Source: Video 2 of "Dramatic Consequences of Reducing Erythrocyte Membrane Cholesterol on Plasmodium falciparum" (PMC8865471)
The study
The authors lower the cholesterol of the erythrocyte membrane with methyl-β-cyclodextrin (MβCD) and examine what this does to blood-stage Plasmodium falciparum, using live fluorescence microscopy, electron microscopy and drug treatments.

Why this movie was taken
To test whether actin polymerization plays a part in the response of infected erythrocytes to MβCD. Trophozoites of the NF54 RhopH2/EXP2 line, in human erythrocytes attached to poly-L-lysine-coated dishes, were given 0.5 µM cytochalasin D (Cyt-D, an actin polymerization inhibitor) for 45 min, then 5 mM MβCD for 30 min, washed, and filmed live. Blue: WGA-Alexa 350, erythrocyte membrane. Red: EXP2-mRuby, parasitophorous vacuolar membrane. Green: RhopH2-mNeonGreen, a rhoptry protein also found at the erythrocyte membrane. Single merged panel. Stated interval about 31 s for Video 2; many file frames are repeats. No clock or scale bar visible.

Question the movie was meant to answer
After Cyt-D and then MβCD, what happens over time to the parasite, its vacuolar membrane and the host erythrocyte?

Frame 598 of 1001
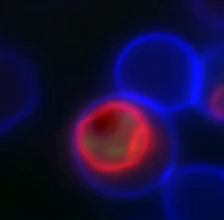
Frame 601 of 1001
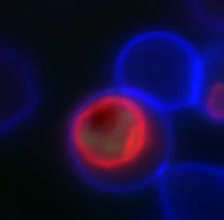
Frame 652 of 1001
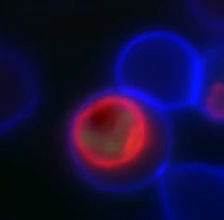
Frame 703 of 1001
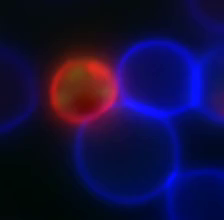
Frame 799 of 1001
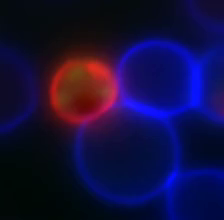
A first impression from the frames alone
Trophozoite leaves in one sampled step, still ringed by vacuolar membrane, and its host stays round. Seen: at 652 the WGA outline encloses the EXP2-ringed parasite. At 703 the parasite lies outside with a continuous EXP2 ring, and the host is a round WGA outline with no visible EXP2 body inside. Established: normal egress is by merozoites from a ruptured schizont, so this is not that. Inference: a local opening let the whole vacuole out, and Cyt-D-sensitive actin assembly was not required if the drug worked. The opening itself was not seen, and one cell shows neither frequency nor MβCD causality.

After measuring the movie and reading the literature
Drug-treated malaria parasite pops out of red cell
In the one infected cell followed, between two consecutive images about 31 seconds apart, a malaria parasite still ringed by its vacuole-membrane marker moves outside a red cell that keeps its round outline; this is the event the authors made the movie to show.

What cannot be tested here comes first: there is one exit in one followed cell, no untreated or Cyt-D-alone movie, no check that the drug stopped actin assembly, and no z-stack.

The first reader saw a real event. A trophozoite enclosed by the erythrocyte outline is, in the next image, outside it, still ringed by EXP2, while its former host remains a round WGA outline with no EXP2 body inside. The file's 1001 frames hold only 11 distinct images, so the event lies between images 7 and 8, at most about 31 s apart. The parasite centre moves from 13.6 to 73.6 px from the host centre, beyond the 51.8 px host radius. Red in the host lumen drops from 131.5 to 10.6, the level of the uninfected neighbour. Blue at the parasite rim falls from 99 to 43, with no closed WGA ring. Surrounding cells match across the jump, so it is not a splice.

Of two other movies, one shows an exit: a trophozoite with MβCD alone, leaving EXP2 fragments at the host. A ring-stage parasite does not leave, as the paper states.

The interpretation is partly supported. Seen: exit with a kept host outline after Cyt-D and MβCD, 1 of 1 cell. Untested: that actin assembly is unnecessary, and that an opening was the route; I found no exit count for the combined treatment. 'Whole vacuole' should read 'EXP2-labelled ring': EM shows a broken PVM and Fig 2F shows a crescent. 'Host intact' should read 'outline kept': phalloidin enters 60-70% of treated cells.

Nothing in the core finding is new. The Video 2 legend is titled with it, Fig 2 and Fig S1 show it, and the Discussion draws the actin conclusion. Non-lytic expulsion that survives cytochalasin is also known for Cryptococcus in macrophages.

Two small features are not described in the passages I read. Before exit the host outline shrinks (57.0 to 50.2 px, with poor fits at both ends), and touching cells partly spring back when the parasite leaves. But a non-expelling ring-infected host also shrinks, by 8% of its area. After exit the host WGA rim peak nearly vanishes where the parasite sits (prominence 3-12 against 43-56 elsewhere), although a weak inner ridge appears at 951. A plugged opening or an indented, tilted membrane would both fit. Fast 3D imaging with a permeability tracer, in many cells, would decide.

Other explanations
1. Parasite still wrapped by host membrane, or a bud (4%): against, blue at its rim falls to 43 and no closed ring is seen. Not fully excluded without z, and WGA was applied before the drugs, so newly exposed membrane would be unstained.
2. Parasite slid above or below the host, or a focus jump (2%): against, host and neighbour rims remain sharp, the parasite is beside the host, and this holds in all four images after exit. For some focus change: neighbour radius drops 38.3 to 35.1 px and the parasite ring 31.4 to 28.3 px at the same step.
3. Splice, or a different field (1%): against, surrounding cells match before and after.
4. Ordinary egress: against, one body with an EXP2 ring leaves and no merozoites are seen.
5. Illumination or mechanical stress rather than MβCD: not testable with this movie; the paper's counts favour MβCD.
For the WGA-poor patch: true gap plugged by the parasite (about 35%) versus indented or tilted rim, low signal, or chroma compression next to bright red (about 65%). Bright red next to the rim did not suppress blue before exit, which argues only against compression; the 6 px overlap and the inner ridge at 951 favour indentation.
For the host shrinkage: contraction or rounding versus tilt, poor circle fit and pulling by adhering cells. The Video 3 ring-infected host also loses about 8% of contour area (4777 to 4396) with no exit, so shrinkage is not specific to expulsion.

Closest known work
Nearest: PMC8865471 (source, opened): same event, same movie, same conclusion. It cites an earlier fixed-cell study in which MβCD releases trophozoites (that paper not opened). Nothing in the core finding is left as new; what is left is only the exploratory contact-patch and shrinkage measurements in 1 cell.
PMC2920849 (opened at passages): Cryptococcus non-lytic expulsion from macrophages, where cytochalasin D roughly doubles expulsion (24% to 46%); same idea of exit without actin assembly, different host and pathogen.
PMC5824807 (opened at passages): P. berghei gametocyte egress through a single erythrocyte-membrane pore; differs because the host swells first, the PVM vesiculates and the host membrane finally breaks up.
PMC4058088 (opened at passages): MβCD at 1.2 mM collapses the cholesterol gradient of parasitized erythrocytes with no lysis observed; no expulsion in the passages read.
PMC5612957 and PMC4608996 (abstract openings only): normal merozoite egress, a different process.

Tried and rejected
In-plane rotation at exit: the dark pole turns from 123 to -83 deg but the bright EXP2 patch only from -12 to 38 deg, so no single in-plane rotation fits; no claim made. Parasite shrinkage at exit (ring radius 31.4 to 28.3 px): could be rounding, focus or membrane loss; the neighbour's fitted radius also falls at that step; not claimed. Clean EXP2 ring here versus fragments in Video 1 as a Cyt-D effect: n=1 each, Fig S1 shows clean rings with MβCD alone and Fig 2F a crescent with Cyt-D; rejected. Host volume from radius: no z or scale; rejected. Contrast ratio at 651 using the inner baseline is invalid because the parasite lies there, and the pre-exit prominences at 124-140 deg in a check are inflated for the same reason; raw peaks there are 102-110. Host shrinkage as a step specific to expulsion: rejected, Video 3 host shrinks too. A check failed and was rerun as a check.

